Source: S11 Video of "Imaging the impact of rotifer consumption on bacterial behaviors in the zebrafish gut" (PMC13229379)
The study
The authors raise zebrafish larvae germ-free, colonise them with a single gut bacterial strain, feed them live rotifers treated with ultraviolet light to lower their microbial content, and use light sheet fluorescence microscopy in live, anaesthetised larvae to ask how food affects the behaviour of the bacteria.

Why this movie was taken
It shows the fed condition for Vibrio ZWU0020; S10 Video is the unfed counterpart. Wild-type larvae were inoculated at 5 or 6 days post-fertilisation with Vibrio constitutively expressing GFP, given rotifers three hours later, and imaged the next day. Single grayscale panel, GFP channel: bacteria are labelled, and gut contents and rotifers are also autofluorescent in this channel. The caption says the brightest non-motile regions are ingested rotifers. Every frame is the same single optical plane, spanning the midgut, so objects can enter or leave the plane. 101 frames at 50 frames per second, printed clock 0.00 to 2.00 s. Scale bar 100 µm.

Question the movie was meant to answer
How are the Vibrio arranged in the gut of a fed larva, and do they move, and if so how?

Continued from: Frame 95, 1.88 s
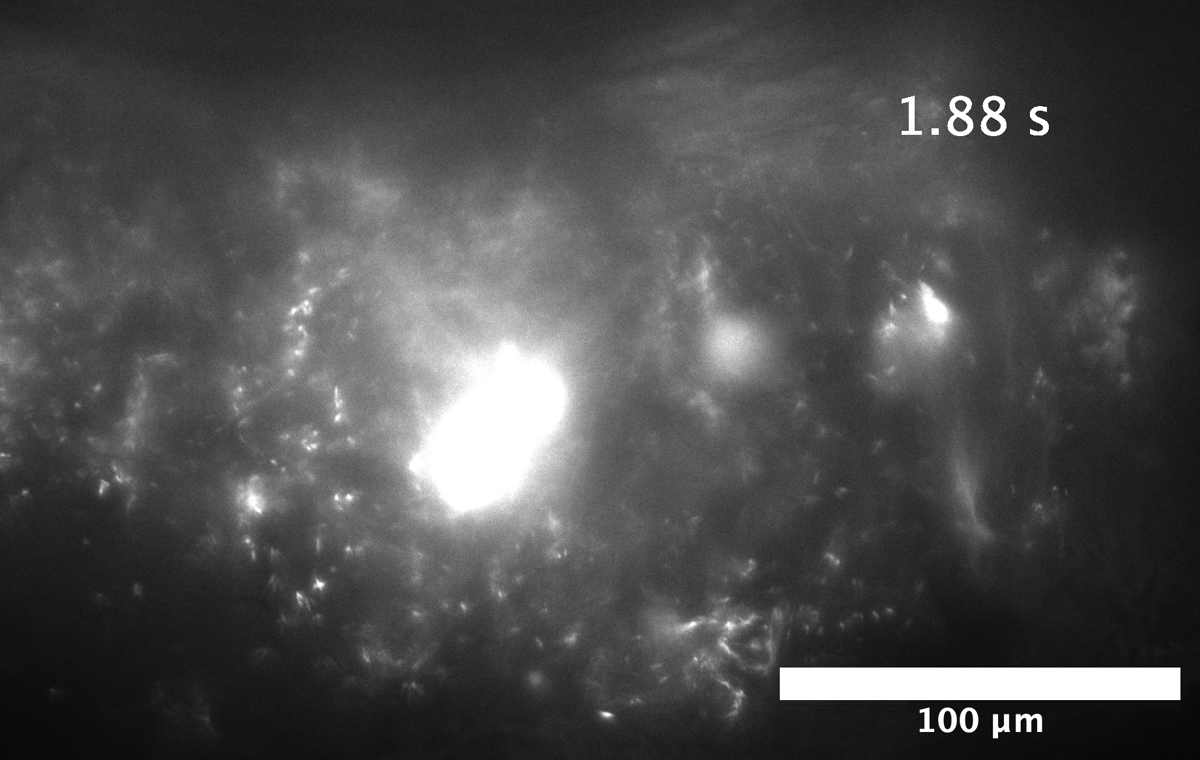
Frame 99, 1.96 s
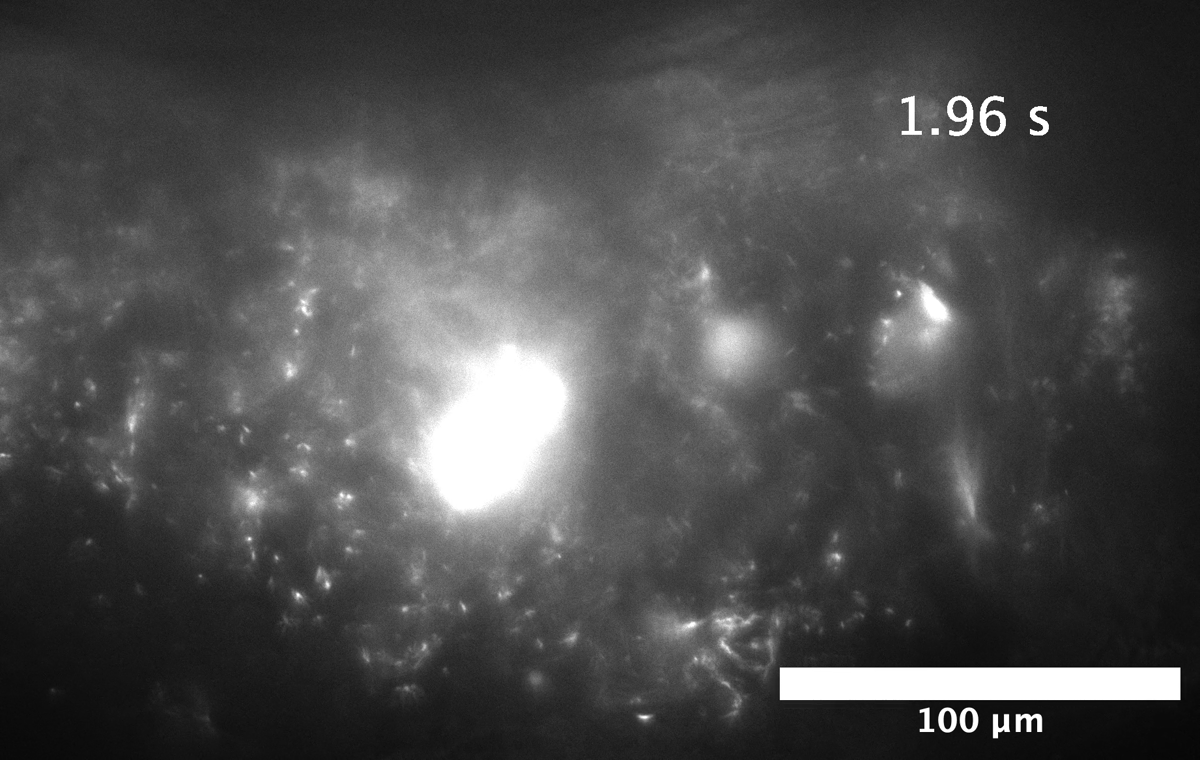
One Vibrio, or a close pair, can be followed swimming along the lower gut margin. The elongated body keeps the same heading toward the tangle, covering about 10 µm between 1.88 and 1.94 s, or about 160 µm/s. It then nearly stops by 1.96 s, still in view. A pair of specks only about 5 µm from its path and the tangle hold still, so a run followed by a pause or turn is likelier than gut movement or a shared current, unless those specks are attached.

On the rotifer's flank toward the dense field, a chain of specks thins to about two spots by 1.94 s. Two short, slanted bodies appear below it at 1.92 s and leave the plane within 20 ms, like crossing swimmers. A close pair nearby holds its place throughout. Near the lower margin, the anchored streak, star-shaped at 1.88 s, stretches at 1.94 s and splays by 1.96 s without travelling, supporting a pivoting, tethered object.

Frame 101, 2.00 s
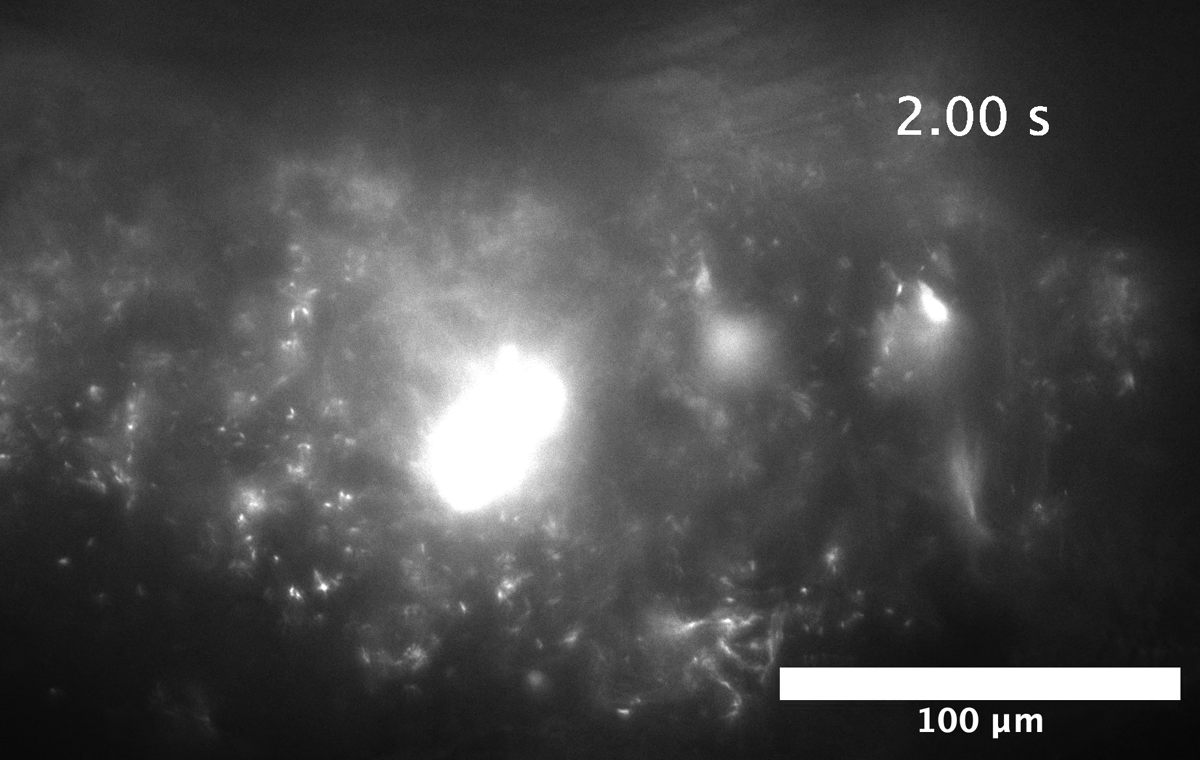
Vibrio are still swimming among a motionless meal at the end of the record. Along the lower gut margin, the body that had paused at 1.96 s, if it is the same one, shifts about 5 µm back away from the tangle by 1.98 s, then hardly moves by 2.00 s. A pair of specks within about 5 µm stays put, so a swimming reversal is the likeliest reading; V. cholerae tracked outside the gut runs, reverses and frequently slows [PMC8478464]. Because the body also dims and changes shape, a second cell entering the plane is not excluded.

On the rotifer's speck-rich flank, two slanted cells vanish within 20 ms while others gather near its lower edge. The splayed streak keeps its place as its arms rearrange, so anchored, pivoting cells remain likely.

Over two seconds, this fed gut holds mostly dispersed, probably motile Vibrio with a held minority. Cells lingered on food for at most a few tenths of a second in this plane and did not build up there. Any effect of feeding needs the unfed comparison.

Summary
The fed midgut is a lumen of mucus and food in which GFP-labelled Vibrio live as a largely dispersed population. Through 0.00 to 2.00 s the ingested rotifer, the small inclusion and the main strands of the tangle near the lower margin kept their places, so no gut contraction moved the contents. Around them the bacteria turned over within tens of milliseconds, too fast for diffusion and most consistent with flagellar swimming through the thin plane. Short tracks gave about 75 to 165 µm/s (0.06–0.20, 0.62–0.68, 0.86–0.90, 1.08–1.12, 1.80–1.94 s), from near to above the 94 µm/s average of V. cholerae in buffer [PMC8478464]. Cells repeatedly gathered beside the inclusion (0.74, 1.28, 1.72, 2.00 s) and mostly dispersed between visits, but one speck lingered at its hazy edge for about 0.35 s (1.24–1.60 s). A minority was held: the streak near the lower margin bent, splayed and became star-shaped on one base throughout, and a cell that arrived beside it at 0.44 s stayed put for about 0.8 s. The isolated speck was slow rather than fixed, creeping about 2.5 µm by 1.0 s and 6 to 7 µm by 2.00 s.

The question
Partly answered. Vibrio are arranged mainly as scattered single cells and small, changing groups, apparently densest on one flank of the rotifer and toward the lower margin, though light blocked by food may dim other regions. Many move, probably by independent swimming: one cell runs out and back past a still neighbour (0.06–0.20 s), and another runs, pauses and probably reverses (1.80–2.00 s). Self-propulsion is inferred, since tracks are short and small eddies remain possible. Roughly one in six bright specks kept its place for most of the record, against almost none in the unfed counterpart (S10), but some fixed specks may be autofluorescent food. The tangle may be bacterial aggregate or debris, and glare hides the rotifer's surface. One plane in one fish cannot give aggregated fractions or a feeding effect.

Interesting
1. Vibrio kept reappearing at the inclusion's hazy edge, especially the side facing the rotifer. This could be chemotaxis, trapping by surfaces, or chance crossings. Recurrence is clear, attraction uncertain. Fast volumetric tracking of wild-type and chemotaxis-deficient strains around food and inert beads would separate these.

2. The streak near the lower margin lengthened from about 3 to 13 µm and shortened again without its base travelling. Cells may be tethered to mucus or food by a pole or flagellum, with rotation still active; the companion fed stack (S9) shows red-autofluorescent filaments through the lumen that could be such a scaffold. I am confident of anchorage, not of its cause. Mucus staining, flagellar labelling and motor mutants would test it.

3. Two cells ran and turned back (0.06–0.20 and 1.80–2.00 s). This fits the run-reverse swimming known in V. cholerae [PMC8478464] and may help cells escape confined spaces. Confidence is good for the first and moderate for the second, where another cell could explain the return. Sparse labelling with volumetric tracking would give the frequency.

